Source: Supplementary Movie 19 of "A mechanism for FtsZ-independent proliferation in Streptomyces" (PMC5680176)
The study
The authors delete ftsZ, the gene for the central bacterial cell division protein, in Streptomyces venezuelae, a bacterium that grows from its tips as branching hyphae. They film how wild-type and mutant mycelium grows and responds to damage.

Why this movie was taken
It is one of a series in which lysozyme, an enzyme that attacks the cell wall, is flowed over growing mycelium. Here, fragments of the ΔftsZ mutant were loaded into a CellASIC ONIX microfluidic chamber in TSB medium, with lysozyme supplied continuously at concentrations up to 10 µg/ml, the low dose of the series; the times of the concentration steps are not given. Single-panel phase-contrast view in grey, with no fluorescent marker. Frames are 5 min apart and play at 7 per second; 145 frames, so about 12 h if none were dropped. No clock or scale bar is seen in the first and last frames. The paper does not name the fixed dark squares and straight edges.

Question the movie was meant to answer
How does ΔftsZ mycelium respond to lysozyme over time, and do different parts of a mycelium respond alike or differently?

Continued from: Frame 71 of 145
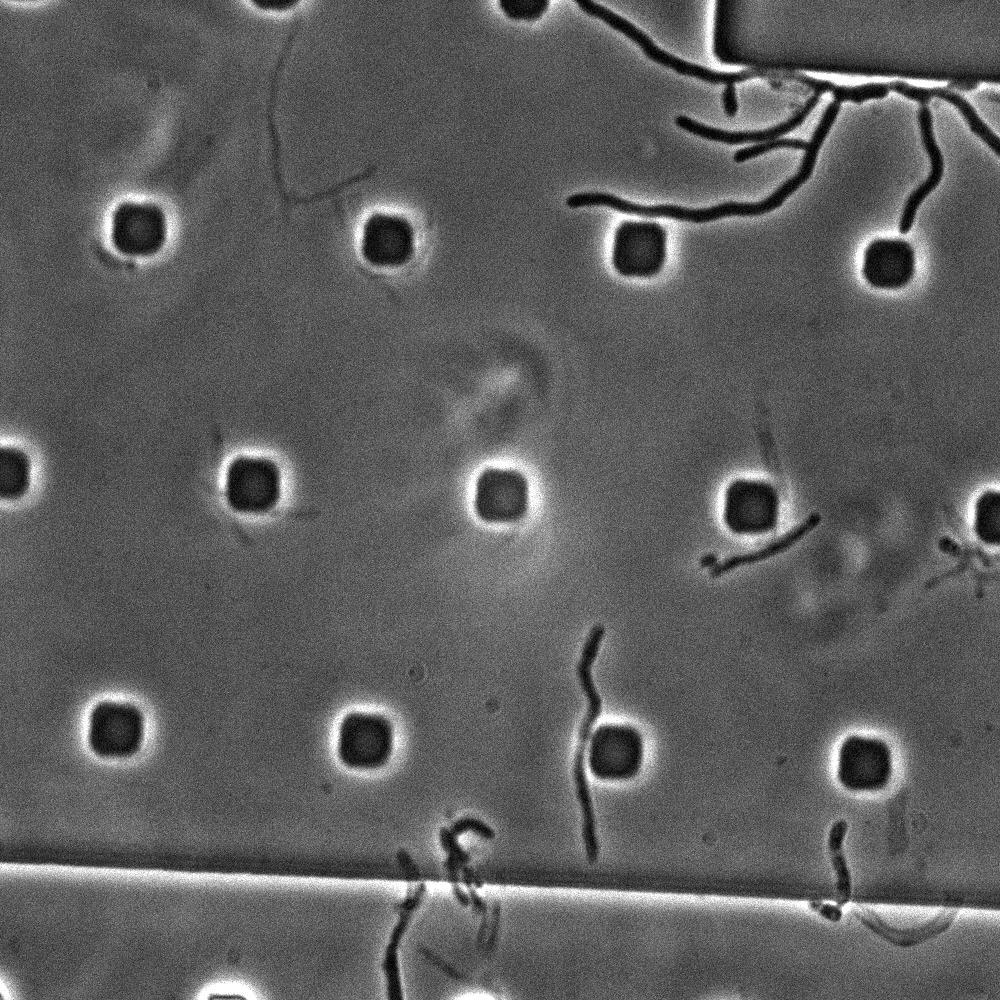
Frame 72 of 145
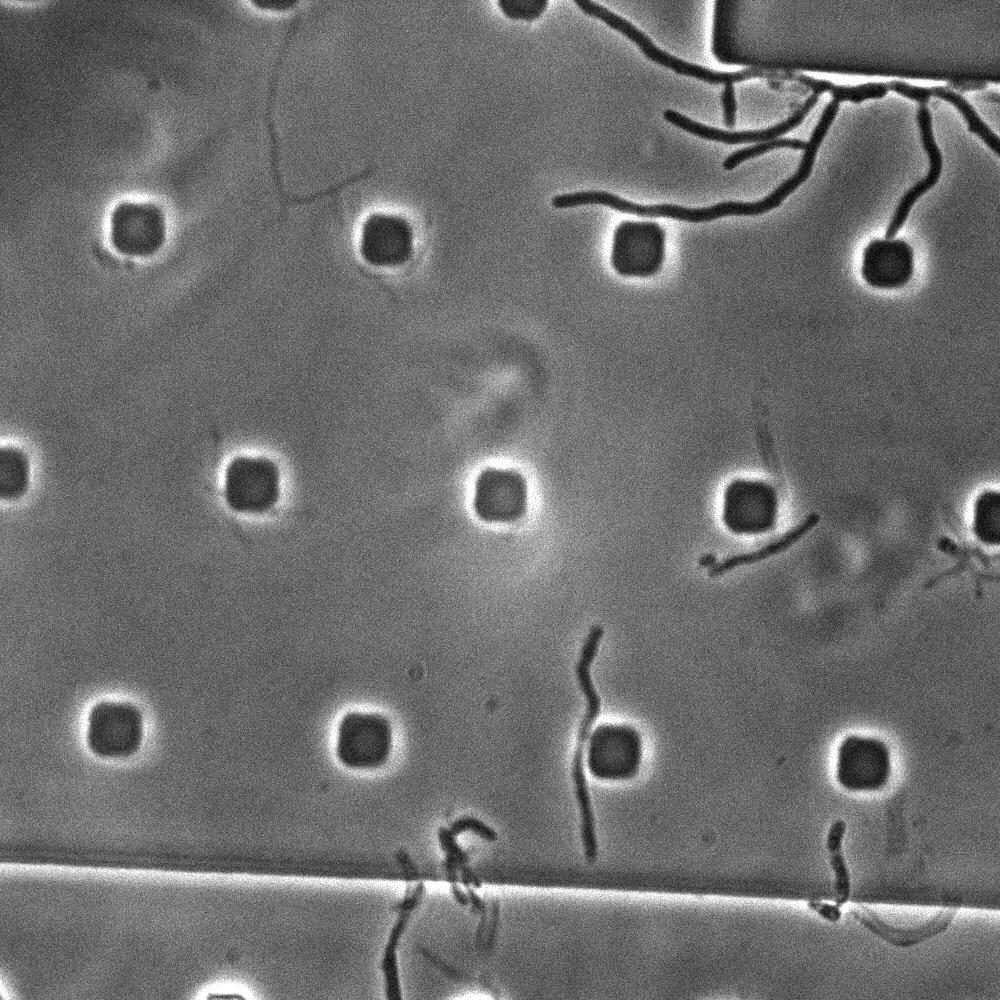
The tips of the growing mycelium advance together, and at much the same pace. In five minutes the main branch, the two side branches behind it and the branch heading for the next post each add roughly one hyphal width, and the newer stub on the corner arm adds slightly less. These tips differ in age and distance from the parent, so none seems starved by its neighbours. Probably the shared cytoplasm supplies each polarisome, while the polarisome itself limits the rate. The junctions behind them stay put and the hyphae remain dense, so any lysozyme cutting is still matched by wall synthesis.

The branch reaching the post's face also shifts sideways along its end segment. Growth against an obstacle could push the flexible young hypha aside, though flow could also bend it. Its narrowed end lies in the post's halo, so that thinning is not evidence of damage.

The long hypha and its neighbours stay dense and static, and the clump's curved projection changes too little to judge.

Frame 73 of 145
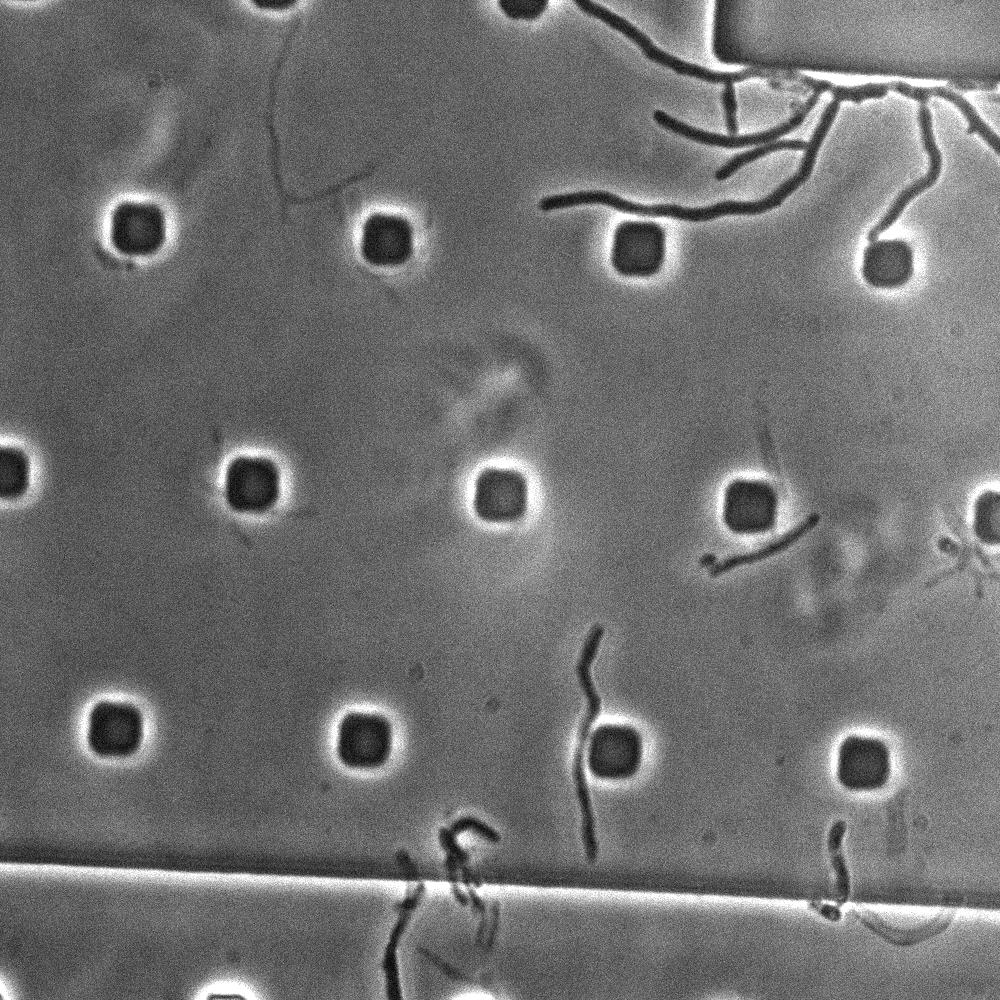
The growing mycelium keeps extending at all its tips, and the most telling one is the branch pressed against the post. Its end segment slides along the face to the post's corner while the bend behind it stays put, and it still gains about one hyphal width, much like the free main tip. This supports growth against an obstacle, rather than flow alone, as the cause of last interval's sideways shift: turgor and apical wall insertion probably continue while the flexible young hypha is deflected. The branch looks paler, but the post and the medium around it brighten together, so this is uneven illumination and not cytoplasm loss.

The stub from the corner arm now reaches the neighbouring side branch. Whether it touches or crosses it is unclear, and neither hypha pales or swells there. A small bump on the opposite arm is clearer and may be a nascent branch.

The long hypha and its neighbours remain static and filled, so lysozyme still causes no visible new breach.

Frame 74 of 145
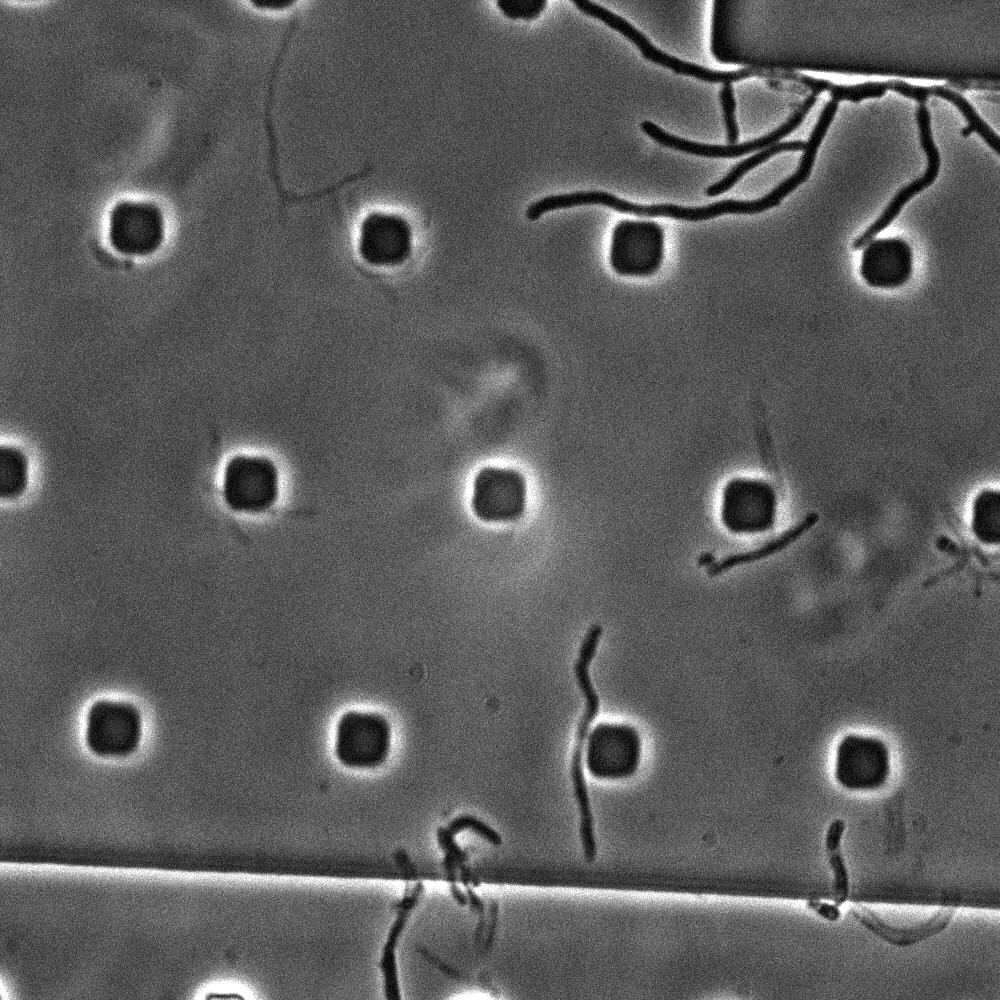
The corner-arm branch is now pushing on its neighbour, which settles last interval's question of touching or crossing. Its tip gains a little under one hyphal width and the side branch it abuts bows away by about the same distance, while that branch's base stays put. The branch has also been brought against the next one, which shifts slightly in the same direction. Turgor and apical wall insertion probably supply the force. The bent hyphae remain dense and evenly wide, so their walls still tolerate bending despite any lysozyme cutting.

The other tips keep pace: the main tip and both side branches extend by roughly a hyphal width, and the branch sliding along the post now projects past its corner. That branch is as dense as before once the field's brightness returns to normal, so it lost no cytoplasm. The bump on the opposite arm has lengthened into a distinct stub, so it is a new branch.

The long hypha and its neighbours remain static and filled.

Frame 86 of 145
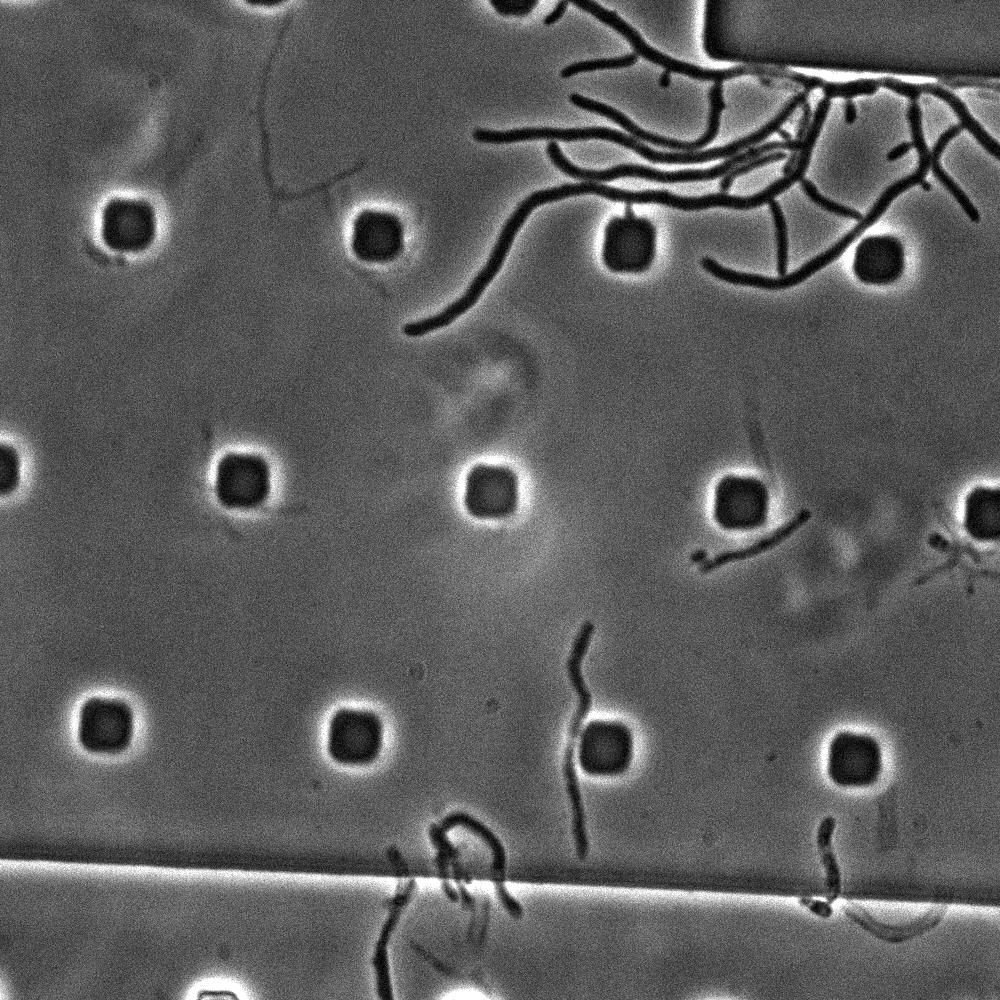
The mycelium is filling in behind its leading tips: these keep a nearly steady pace of about one hyphal width per five minutes over the hour, while new tips arise from older wall. Two branches emerge early from the outer side of the main branch's bend and grow until they meet the branch that has now rounded its post. More stubs appear on the corner arm, whereas the newest stretch of main branch stays bare. In other Streptomyces work, tip polarisomes leave small DivIVA clusters behind that later start branches (PMC3297577), which could explain this delay.

The corner-arm branch turns, follows its neighbour and then diverges, so contact redirects growth without stopping it. Growing hyphae stay dense; pale outlines in the crowded base may be halos or out-of-focus overlaps, so I wouldn't call them lysis.

The clump's curved projection lengthens severalfold and crosses the chamber edge, confirming regrowth beside the damaged remains. The long hypha and its neighbours remain static, and the one beneath the next post has become clearly paler than at the start without emptying abruptly.

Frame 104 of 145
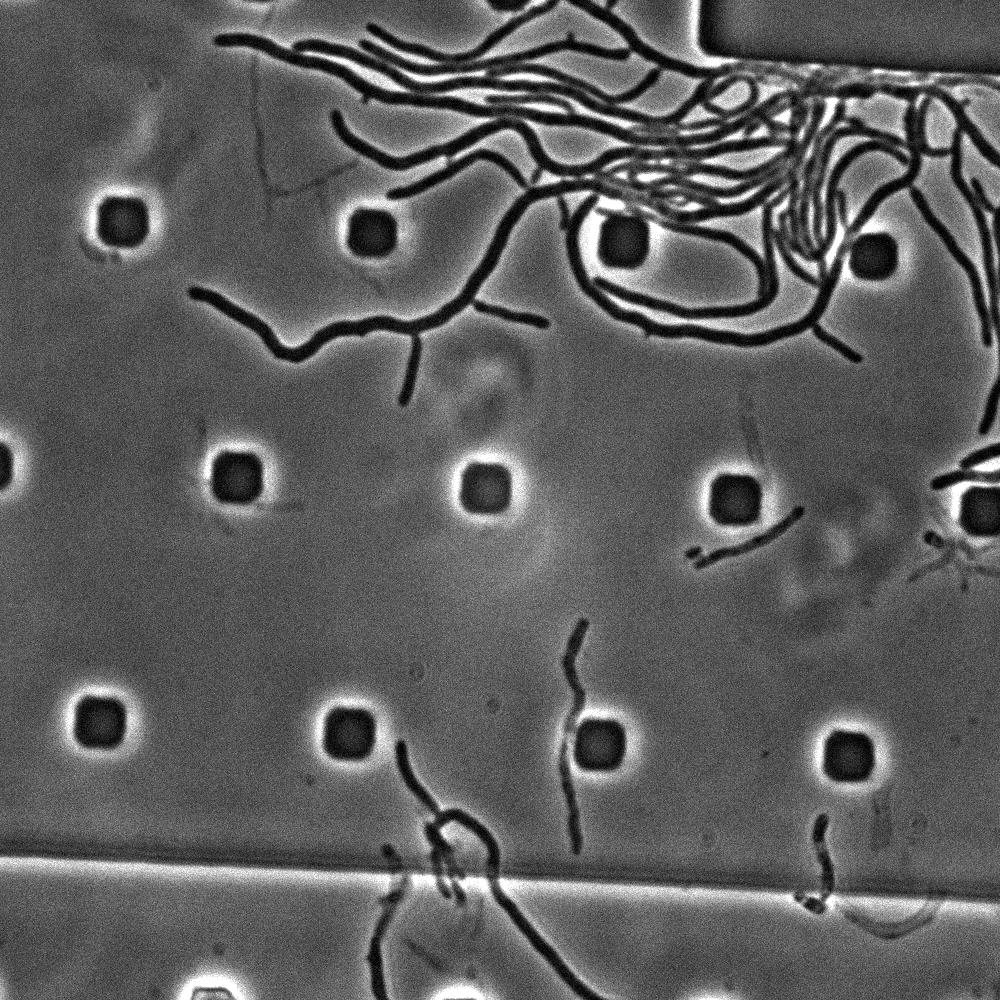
The growing ΔftsZ mycelium is filling in where it was bare, while its leading tips keep roughly their earlier pace over these 90 minutes. The main branch's recently bare stretch puts out two branches about an hour in. One arises close to where the apex stood at the start, so lateral wall becomes a branch site well after the tip passes, consistent with polarisome material left behind, though DivIVA isn't visible here.

In the crowded base, hyphae that meet others turn, run alongside them and form bundles and hairpin bends. The branch that rounded its post now loops around the next one and bows outward as growing neighbours press on it. These hyphae stay continuous, so lysozyme is still not visibly breaching wall under mechanical strain.

The clump's survivor extends far past the chamber edge and, midway, starts a second tip near its damaged end: it has regained multiple polarity sites. The long hypha and its neighbours still do not grow. The long hypha and the one beneath the next post have paled slowly since the start, which suggests gradual loss of contents from cells that are not recovering.

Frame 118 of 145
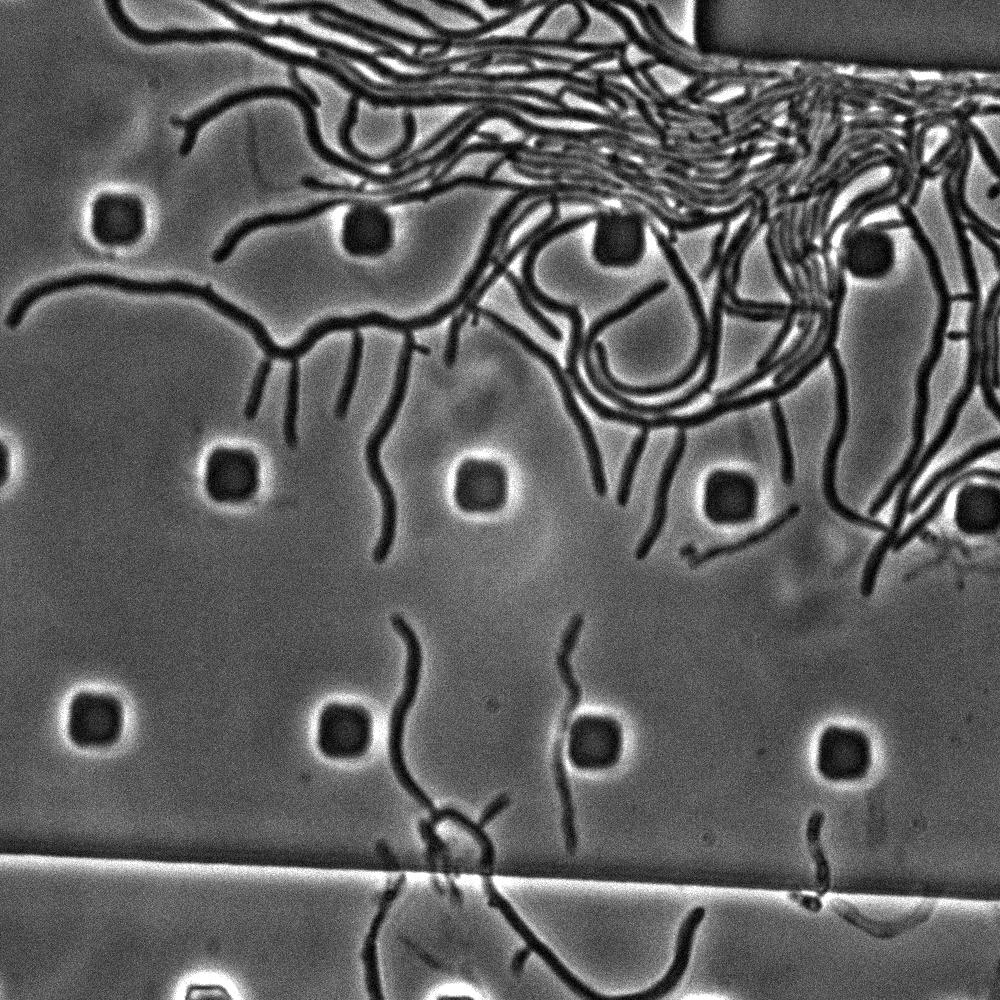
The ΔftsZ mycelium is now putting more of its growth into new tips, while the main apex keeps roughly its earlier pace over these 70 minutes. Several branches emerge from wall behind it, and those on the bowed loop arise on its outer side. In other Streptomyces work, branches favour convex curves, probably because DivIVA gathers where the membrane curves that way, though open space on this side could also favour them.

Packed growth gradually pushes the loop outward by several hyphal widths. A branch leaving it grows straight until its tip meets a neighbour, then bends sharply, probably because continued extension and the moving base compress it. It remains dense and unbroken, so its wall tolerates the load. The greyer base probably reflects crowding, not lysis.

The clump's survivor keeps extending its second tip and gains side branches, so it has rebuilt ordinary branching growth. The long hypha and its neighbours still show no growth or clear lysis.

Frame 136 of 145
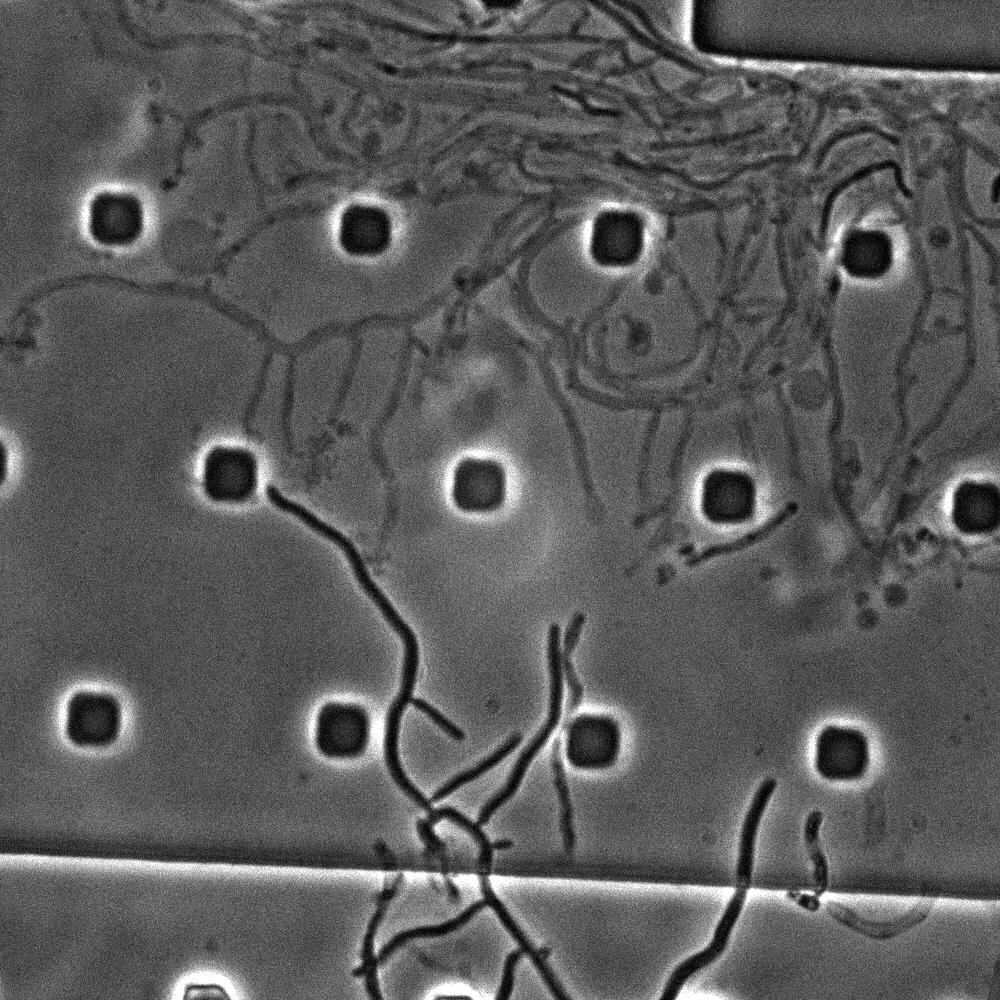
The large ΔftsZ mycelium arrests as one unit and then bursts. Its tips extend at nearly full pace until 595 min, then all stop within five minutes. Over the next half hour they draw back slightly, the longest branches by about one hyphal width, while the hyphae stay dense. Such shortening probably means falling turgor relaxing the stretched wall, and its reach fits a continuous cytoplasm without cross-walls.

Emptying comes in steps. Hyphae passing one post at the edge of view pale at 630–635 min without draining the rest. At 655–660 min granular material, probably cytoplasm, spills beside branch ends that are still dark, and by 670 min nearly the whole network is pale tubes. Many ends carry round bodies, probably membrane-bound cytoplasm, so growing tips, where wall is newest, may be the weak points. Lysozyme is the likely trigger, so earlier density did not prove that wall synthesis was fully keeping pace.

A few segments stay dark, mostly in the crowded base, and are probably closed off by membrane.

The clump's survivor keeps extending and adds several branches. Its continued growth argues against a chamber-wide stop, though local exposure or age could differ.

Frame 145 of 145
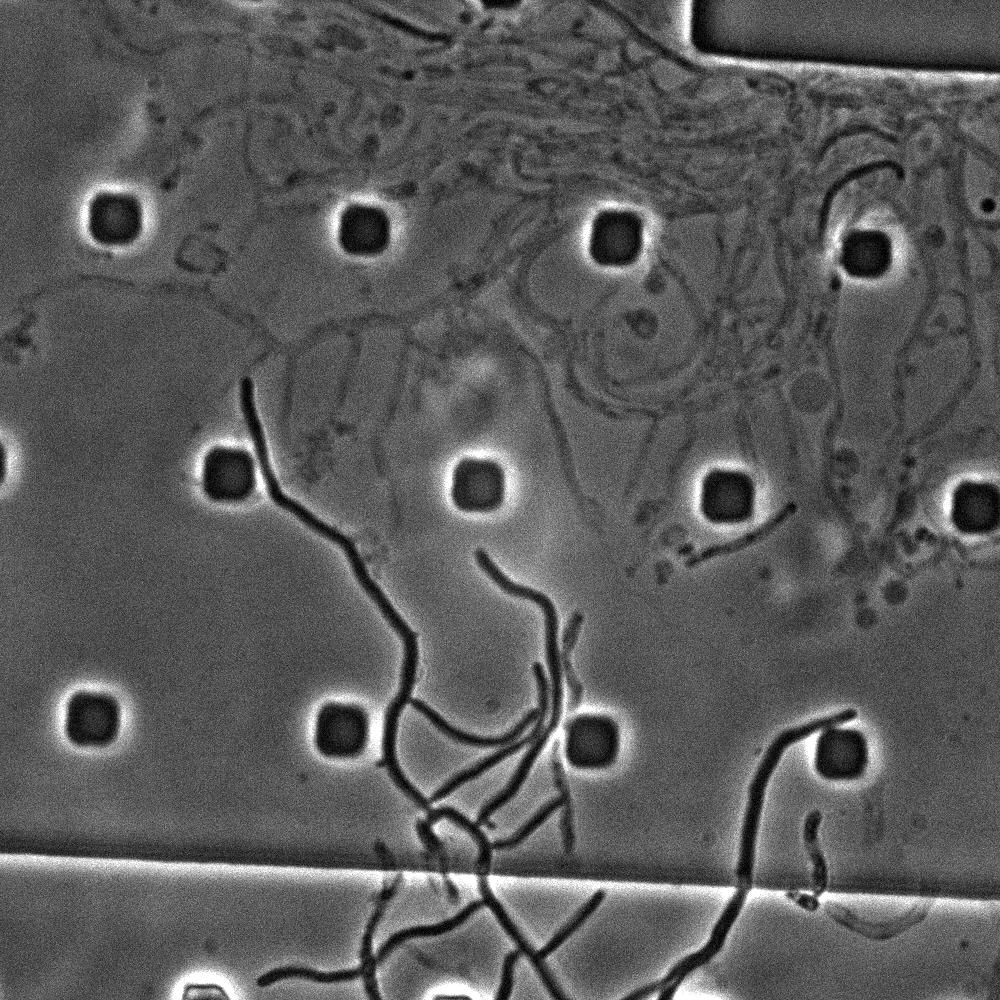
The movie ends with one mycelium dead and another still growing in the same chamber. Over these 45 minutes the clump's survivor keeps extending at about one hyphal width per five minutes, and lateral stubs become branches, so its polarisomes and wall synthesis still work despite lysozyme. The thick hypha entering across the chamber edge is its first regrown tip, which has looped back from outside the view; it meets a post, bends and continues past it.

The lysed network's outlines fade steadily, consistent with lysozyme digesting wall that nobody repairs, and one pale vesicle collapses early. Several of its remaining dark segments disappear. The arc beside a post persists but shortens at one end, and no segment visibly regrows. At the edge of view another dark segment vanishes at 705–710 min as a dense sphere appears beside it. The segment has probably rounded up or slipped out of its weakened wall with its membrane still sealed. In S. coelicolor, membranes can partition even ftsZ-null hyphae (PMC4909990), which may explain how such pieces outlast the rest.

The static fragments are patchy and paler than growing hyphae and may be dead. Response therefore differs between and within mycelia, probably depending on cytoplasmic continuity and local resealing.

